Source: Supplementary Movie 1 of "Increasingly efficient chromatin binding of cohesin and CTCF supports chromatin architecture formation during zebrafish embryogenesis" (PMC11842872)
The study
The authors image single molecules of the cohesin subunit Rad21 and of CTCF in nuclei of live, developing zebrafish embryos at several early stages, and ask how these proteins interact with chromatin.

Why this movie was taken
It is an example of Rad21 mobility at the 64-cell stage. A wild-type embryo was injected at the 1-cell stage with mRNA for HaloTag-Rad21 (HT-Rad21) and for the nuclear membrane marker eGFP-Lap2β. HaloTag was labelled sparsely with the dye JF549, so bright spots on the left are single HT-Rad21 molecules. Right: Lap2β signal of the same nucleus. Imaging used a reflected light-sheet microscope about 3 µm thick, at one nuclear cross-section, with continuous illumination, 11.7 ms per frame, 100 frames (clock 0.00 to 1.16 s). Scale bar 5 µm. Small circles and coloured lines appear to be software detections and tracks, drawn on both panels; their colours are not explained. The dashed outline is probably the tracking region, drawn from the Lap2β signal.

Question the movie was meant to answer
How do individual HT-Rad21 molecules move, if at all, inside the nucleus at this stage?

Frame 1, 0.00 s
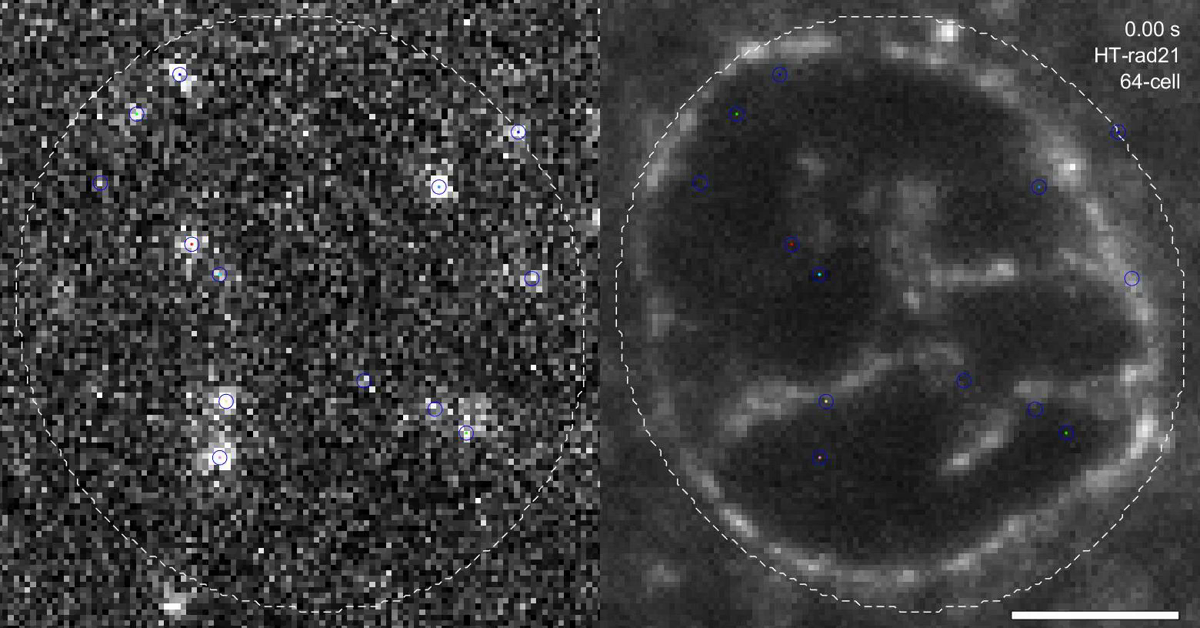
This is one interphase nucleus in a 64-cell zebrafish embryo, a stage of very rapid cleavage cycles that run mostly on maternal supplies, before the main wave of zygotic transcription. Rad21 is the kleisin that closes the SMC1-SMC3 ring of cohesin. In other systems, loaded cohesin extrudes chromatin loops and holds sister chromatids together, while unloaded cohesin diffuses through the nucleoplasm. The experiment tests which behaviour HT-Rad21 shows here: a chromatin-bound molecule should stay nearly in place over many 11.7 ms exposures, whereas a free one should jump or blur within a few.

The nucleus already has an envelope, since Lap2β, an inner nuclear membrane protein, outlines a body about 15 µm across. Lap2β also marks membrane partitions inside it. These are probably remnants of karyomeres, the separately enclosed chromosome groups that fuse after cleavage mitoses, which would suggest early interphase; envelope infoldings are an alternative.

About a dozen HT-Rad21 detections are scattered through the section. Some are compact and bright, suggesting little movement during the exposure; others are faint, as expected for fast, out-of-focus or falsely detected molecules. A couple lie on or outside the Lap2β rim, so they may not be nuclear. One frame cannot separate bound from mobile Rad21.

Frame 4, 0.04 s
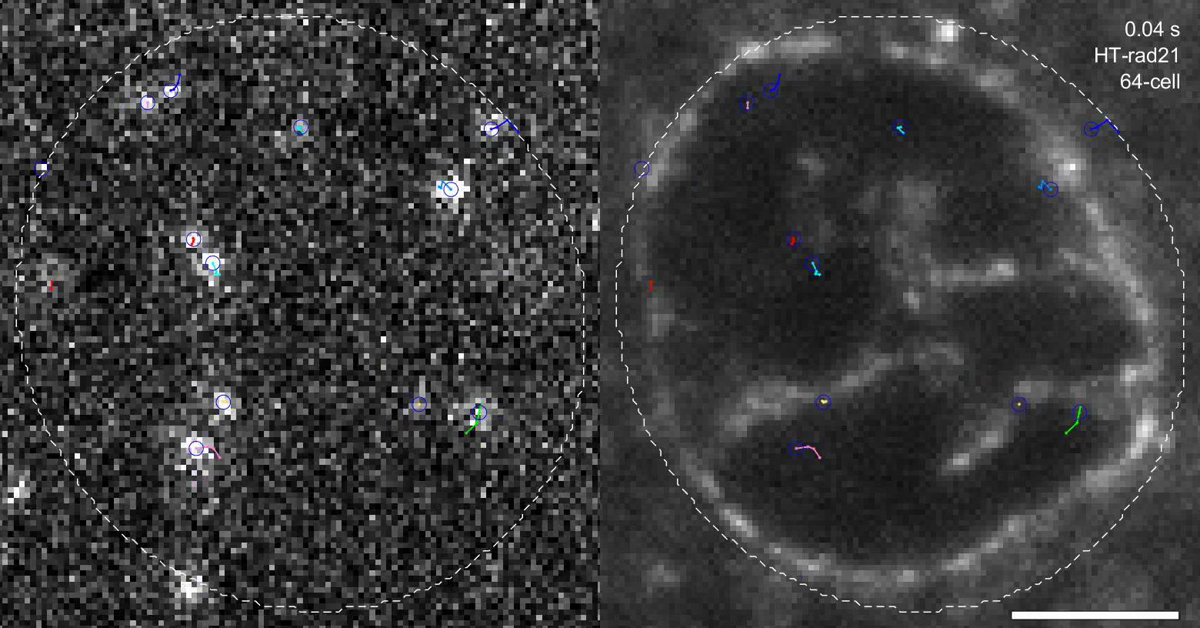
HT-Rad21 molecules already differ in mobility within about 35 ms. Two stay nearly in place: one in the upper-left chamber shifts about 0.15 µm, and one beside a Lap2β partition shifts under 0.1 µm, little more than localization error. This fits chromatin binding, though four exposures cannot tell stably loaded cohesin from a brief contact.

Others wander. The molecule below the partition and one in the lower-right chamber each move roughly 0.8 µm, while a bright one near the upper-right envelope moves about 0.4 µm. Neighbours go different ways while two barely move, so nuclear drift cannot explain this. The longer paths probably reflect diffusion of unbound Rad21, alone or within cohesin; three steps cannot establish directed movement.

Several faint detections vanish after one exposure, so they may be fast molecules leaving the section, blinking dye or noise. The first frame's compact spots were therefore not all immobile: brightness alone does not identify binding.

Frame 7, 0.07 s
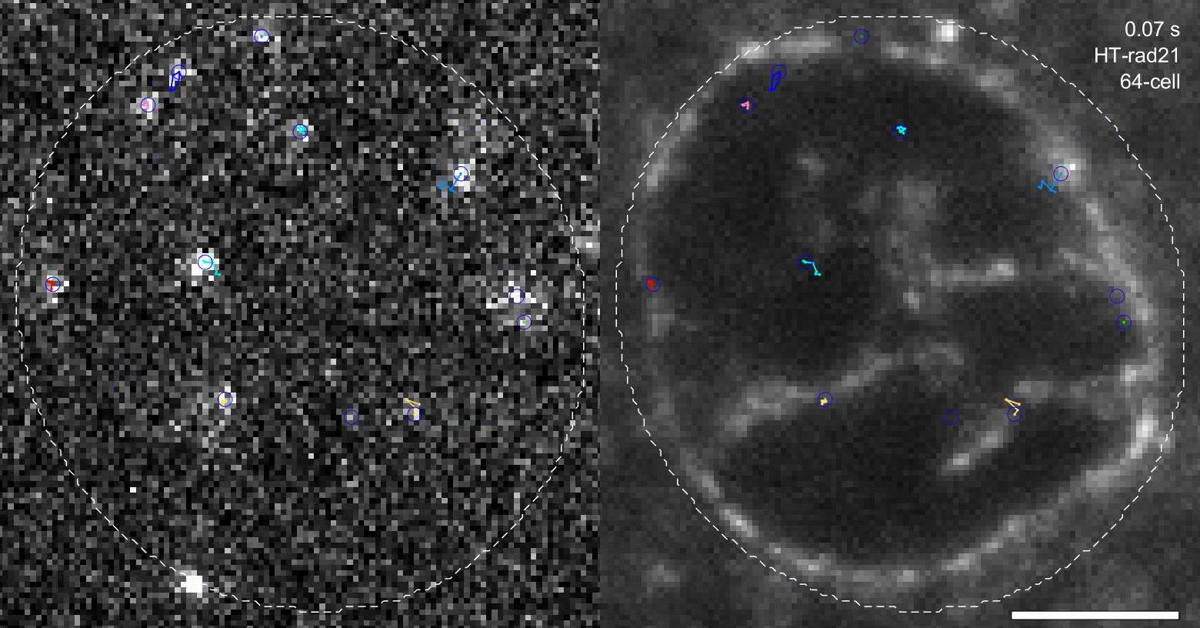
A subset of HT-Rad21 keeps its position while other molecules come and go, so the mixture of mobilities holds up over longer tracks. A dim molecule high in the upper-left chamber, present since 0.01 s, and one at the Lap2β partition shift by only about 0.1 µm across this interval. Chromatin binding becomes more plausible for them, although its lifetime remains unknown. The brighter steady molecule lower in that chamber disappears by 0.05 s, so its stay was seen for only four exposures.

The bright molecule near the upper-right envelope stays within roughly 0.2 µm until 0.06 s, then steps about 0.6 µm toward the rim. This could be release from a brief contact, but chance slow diffusion or mislinking of two molecules would look the same. The wanderers below the partition and in the lower-right chamber are lost, probably by leaving the section, with bleaching or blinking as alternatives. A smeared signal appearing by the right envelope fits fast diffusion.

A bright spot also stays put just outside the lower rim, so immobility alone does not prove chromatin binding.

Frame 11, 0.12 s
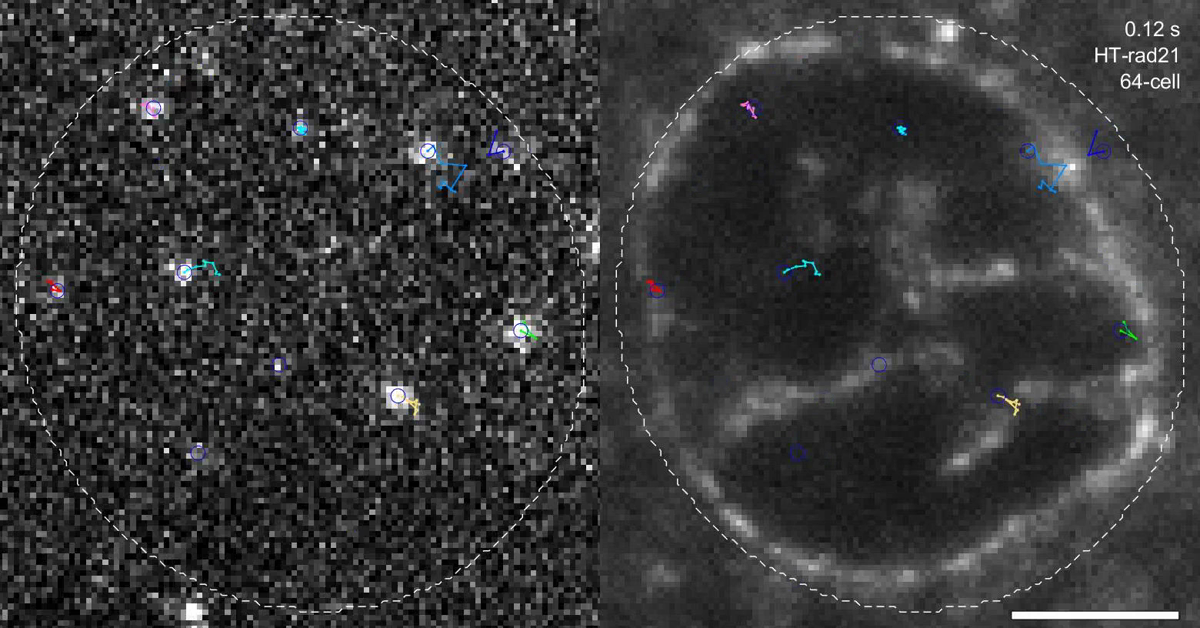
Slow-moving HT-Rad21 now dominates the section, with at least one molecule that behaves as if bound. The one high in the upper-left chamber still scatters by only about 0.1 µm, its steadiness lasting roughly the whole clip so far.

The molecule at the Lap2β partition holds still until 0.09 s, then disappears. A faint haze remains there for one exposure, hinting at release and diffusion, but noise plus bleaching would look alike.

The bright molecule that stepped toward the upper-right envelope turns back inward by about 1.2 µm, so its outward step now looks more like slow diffusion than a clear release. Molecules in the left chamber and near the short right-hand partition also drift about 0.7 µm in small steps, probably as cohesin-sized complexes or Rad21 making brief contacts. By the right envelope, a smeared signal becomes compact, as if slowing or coming into focus.

The spot outside the lower rim now moves about 0.9 µm outward, so its stillness was brief, as a chance pause or a loose attachment in the cytoplasm would be.

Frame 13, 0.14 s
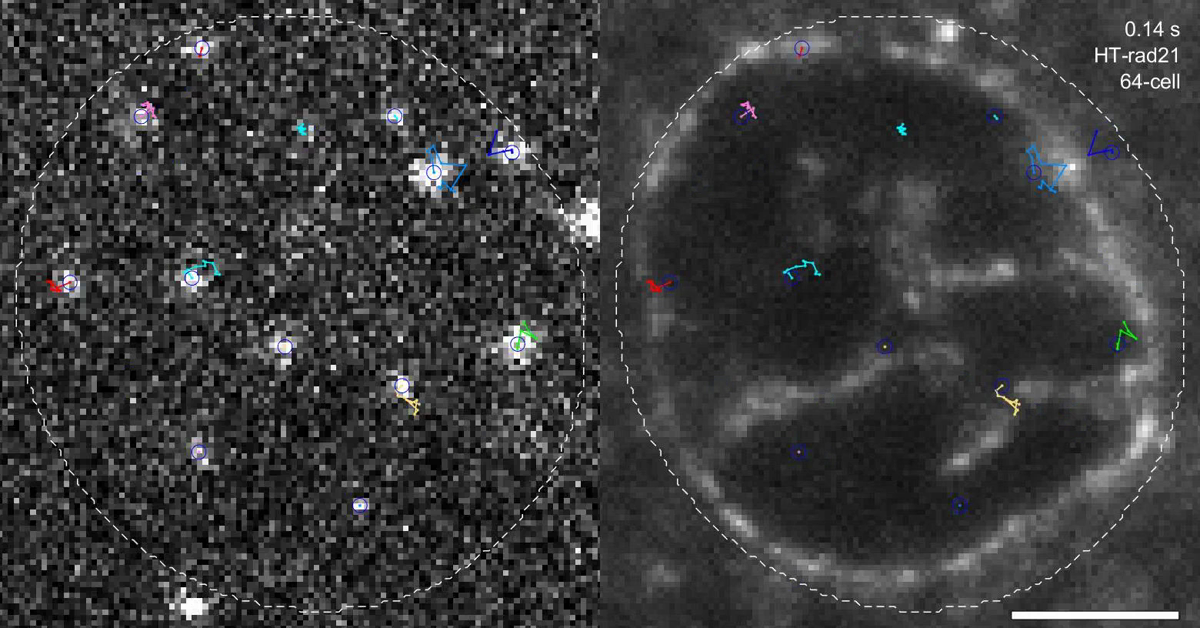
HT-Rad21 remains mostly mobile but slow, while the clearest bound-like molecule keeps its place. High in the upper-left chamber it carries no detection at 0.14 s, yet its signal there is as strong as in the two exposures before. It is a dim spot near the detection limit, so the gap is a missed detection, with no sign of unbinding, bleaching or blinking.

A molecule at the left rim stays compact until 0.13 s, then steps about 0.4 µm inward, as if freed from a brief contact; one step cannot exclude slow diffusion. Other molecules move about 0.3-0.5 µm in differing directions, arguing against whole-nucleus drift. The one near the upper-right envelope also broadens, through faster motion or an overlapping neighbour.

At the end of the central Lap2β partition, haze sharpens into a spot, consistent with a molecule slowing or entering focus. Another compact signal lies about 1 µm outside the upper-right Lap2β rim but inside the dashed outline, so it may be cytoplasmic Rad21 rather than nuclear.

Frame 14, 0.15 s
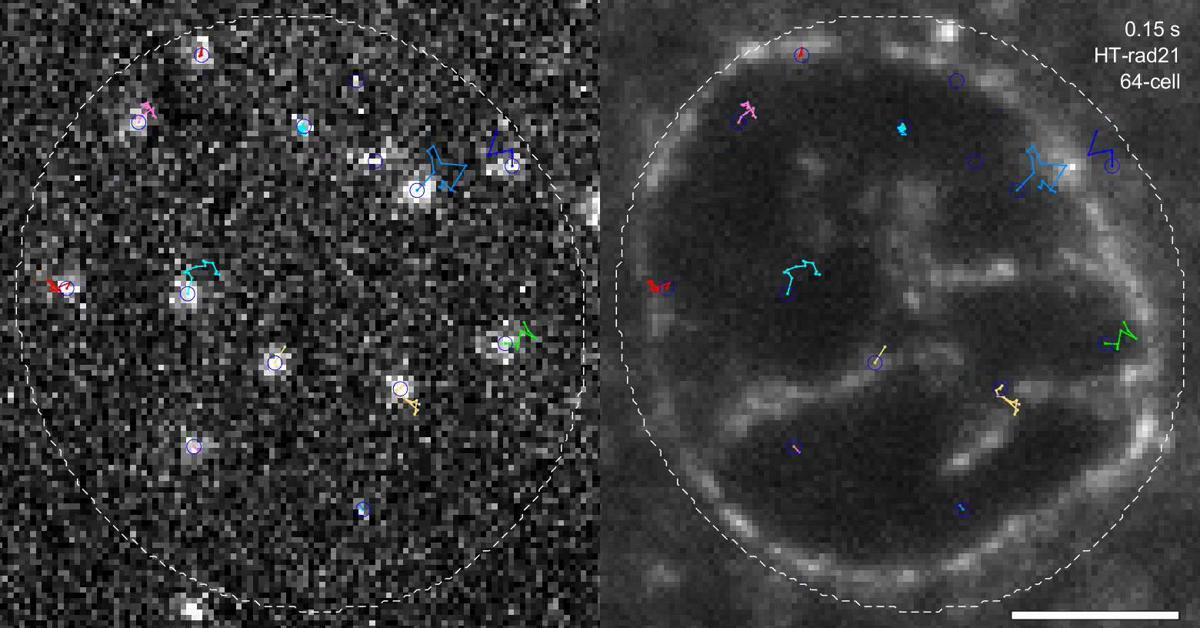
The steadiest HT-Rad21 is probably still on chromatin: the molecule high in the upper-left chamber is detected again within 0.1 µm of its last position, and its signal has not dimmed in between. A single molecule held there throughout is therefore more likely than loss and replacement. Its near-immobility now spans about 0.14 s, a lower limit on its residence time.

Around it, the others keep a wide range of step sizes. The bright molecule inside the upper-right envelope moves about 0.7 µm farther inward, while those in the left chamber and at the end of the central partition each move about 0.5 µm. The last of these looks compact yet mobile, so it was probably in focus rather than captured.

The left-rim molecule moves under 0.2 µm after its larger step, which weakens the case for release into free diffusion. A new smear nearer the nuclear interior could be a fast molecule or an overlapping neighbour now separating from the bright one.

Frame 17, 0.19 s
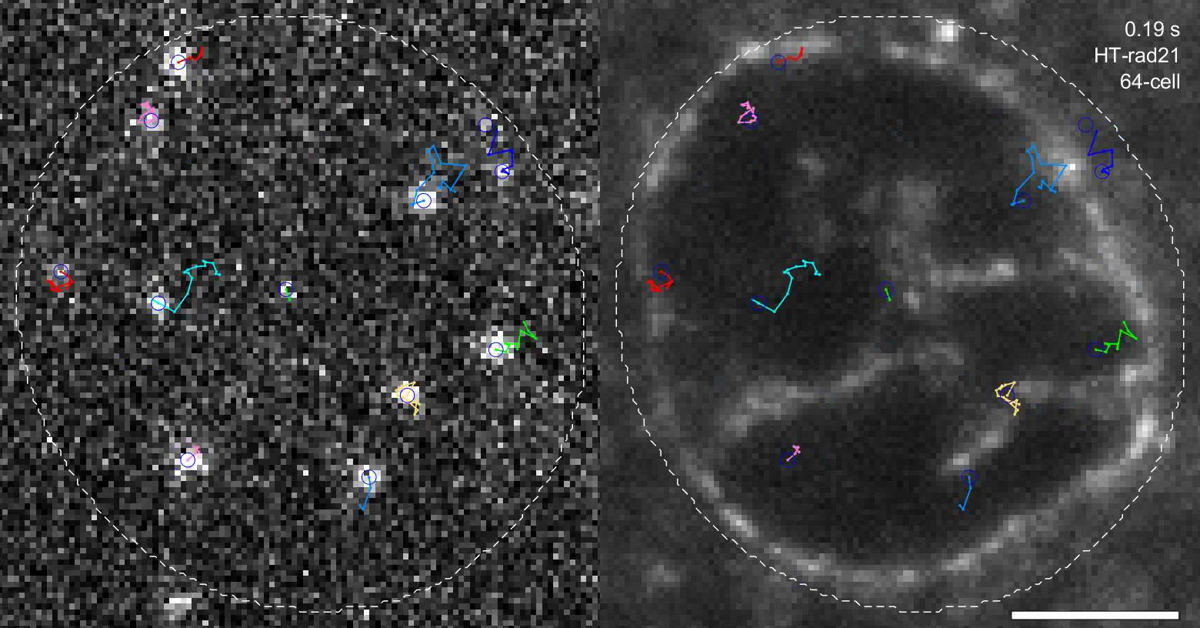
HT-Rad21 keeps one clear bound-like molecule here, while most others move in small, irregular steps. The molecule high in the upper-left chamber stays within about 0.1 µm through 0.18 s. At 0.19 s it has no detection and its signal is weaker, but a glow remains at the site. A dim spot fluctuates this much from noise alone, so this exposure is poor evidence of unbinding, and its dwell is at least about 0.17 s.

Not all motion is equally free. The left-chamber molecule takes two steps of about 0.7 µm, then one of 0.2 µm, and so keeps exploring new space. Those near the left rim, in the upper left and by the short partition double back over earlier positions, perhaps through repeated brief contacts or local crowding, though slow diffusion also revisits sites by chance.

Near the lower tip of the oblique partition beside it, a faint molecule brightens while moving almost 1 µm, probably entering focus. The interior smear is gone after one exposure, favouring a fast molecule. At the central partition, a molecule pauses, broadens and vanishes, suggesting loss of focus or faster motion.

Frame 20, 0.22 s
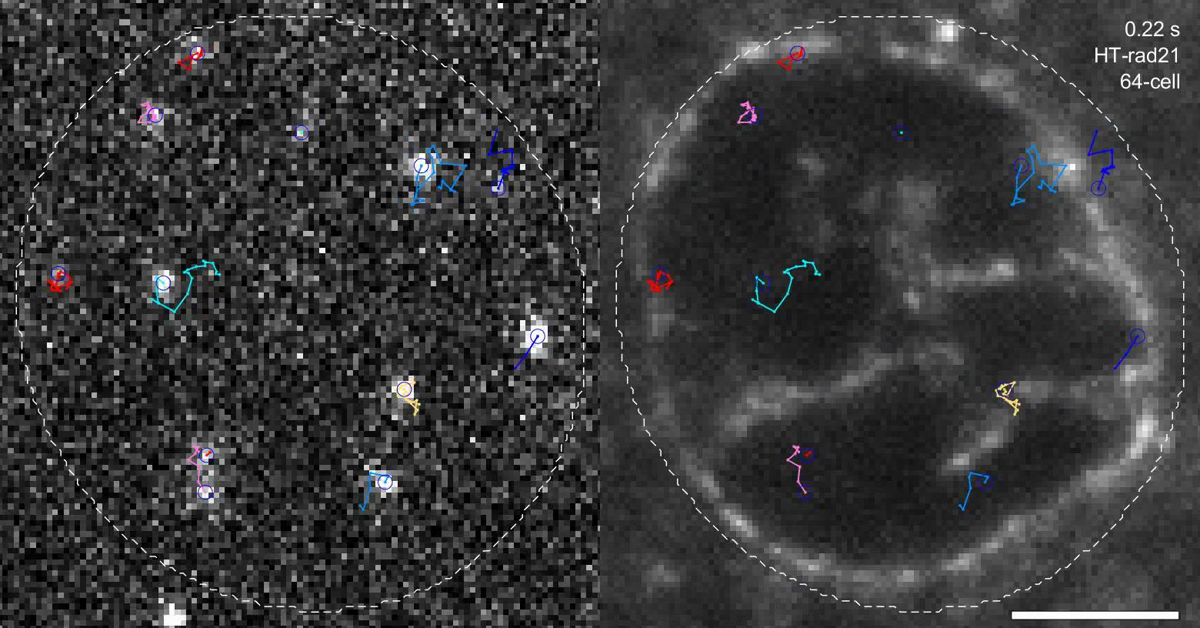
HT-Rad21 now divides more clearly into bound-like, confined and wandering molecules. High in the upper-left chamber the dim, steady molecule is plain again at 0.20-0.22 s, so its weakness at 0.19 s was a fluctuation; it has held one site for about 0.2 s.

At the tip of the short right-hand Lap2β partition, one molecule stays compact and within about 0.2 µm over these exposures. It had doubled back over the same small area earlier, so a chromatin contact or local trapping becomes more plausible, though the dwell is still short. The left-rim molecule also barely moves, but it sits so near the envelope that chromatin need not be what holds it.

Others keep diffusing. The bright molecule inside the upper-right envelope reverses by about 1 µm, and the left-chamber molecule slows to steps of 0.2-0.4 µm as it turns back, so neither path is directed. Near the right envelope, a bright molecule seems to jump about 0.9 µm at 0.21 s, then another 0.65 µm; the track restarts from a faint shoulder, so one molecule may have been split into two tracks. In the lower-left chamber, one signal gives way to two about 1 µm apart, probably a second molecule entering focus.

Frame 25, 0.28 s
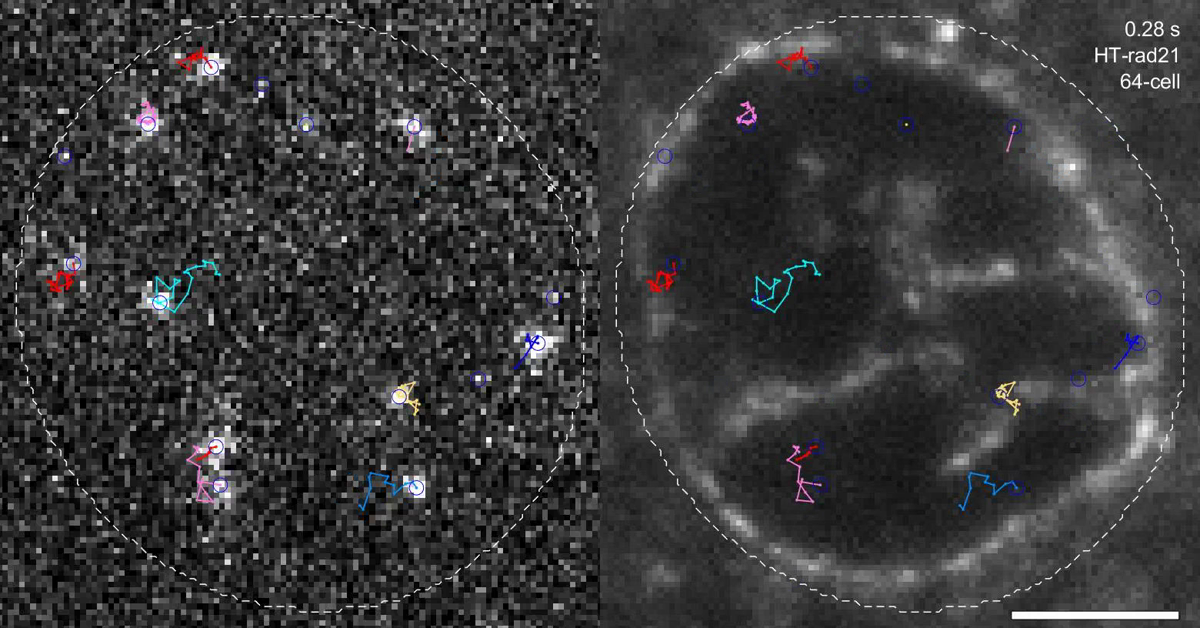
HT-Rad21 keeps bound-like, confined and wandering molecules, and one confinement now lasts longer. The molecule at the tip of the short partition stays within about 0.3-0.4 µm, extending its local stay to roughly 0.09 s. Chromatin contact gains support, although it jiggles more than the dim bound-like molecule high in the upper-left chamber, which is still at its site, so local trapping remains possible. The bright molecule by the right envelope, after its large steps, also stays within about 0.35 µm, as if it had slowed or been captured.

The left-rim molecule holds until 0.26 s, then shifts about 0.4 µm inward and broadens, consistent with release but also with an overlapping neighbour. In the lower-right chamber, another molecule covers about 1 µm in small steps.

The lower-left chamber does hold two molecules: both signals persist, 0.8-1.4 µm apart, and move independently. The upper-right molecule fades at 0.23 s; a signal brightening about 1.2 µm away by 0.28 s could be its return to focus or a newcomer.

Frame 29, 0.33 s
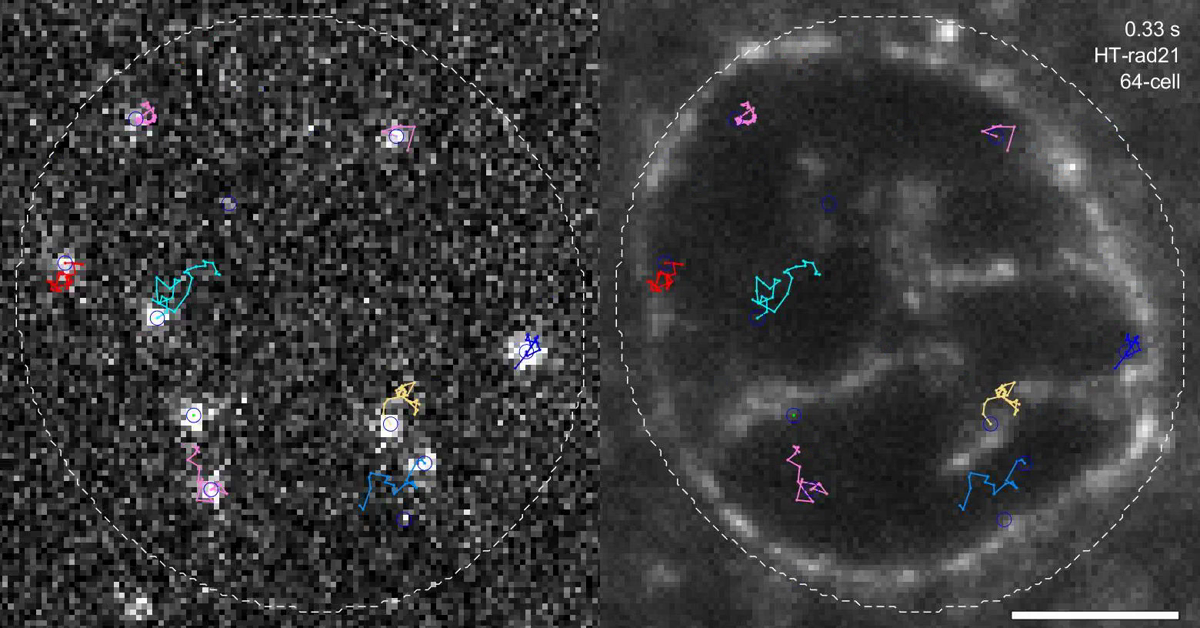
HT-Rad21 confinement proves temporary for the best candidate among the bright molecules. The molecule at the tip of the short partition leaves its small area and travels about 0.9 µm in steps of 0.2-0.4 µm, compact throughout, so brief chromatin contact or local trapping fits better than stable loading. Its path leads to the edge of the neighbouring oblique Lap2β partition, but the 3 µm section cannot show whether it touches the membrane. By contrast, the dim molecule high in the upper-left chamber keeps its site.

The lower-right molecule steps about 0.6 µm by 0.30 s, then stays within roughly 0.3 µm, as if slowed or captured, although slow diffusion can also pause by chance. The left-rim molecule returns outward about 0.5 µm by 0.33 s, weakening the earlier suggestion of release.

In the lower-left chamber, one molecule stays within about 0.3 µm. Its neighbour is lost as a bright spot appears about 0.8 µm away, near the central partition; this could be the same molecule jumping, or the faint signal nearby coming into focus. The molecule at the upper-left envelope fades, through bleaching, blinking or loss of focus.

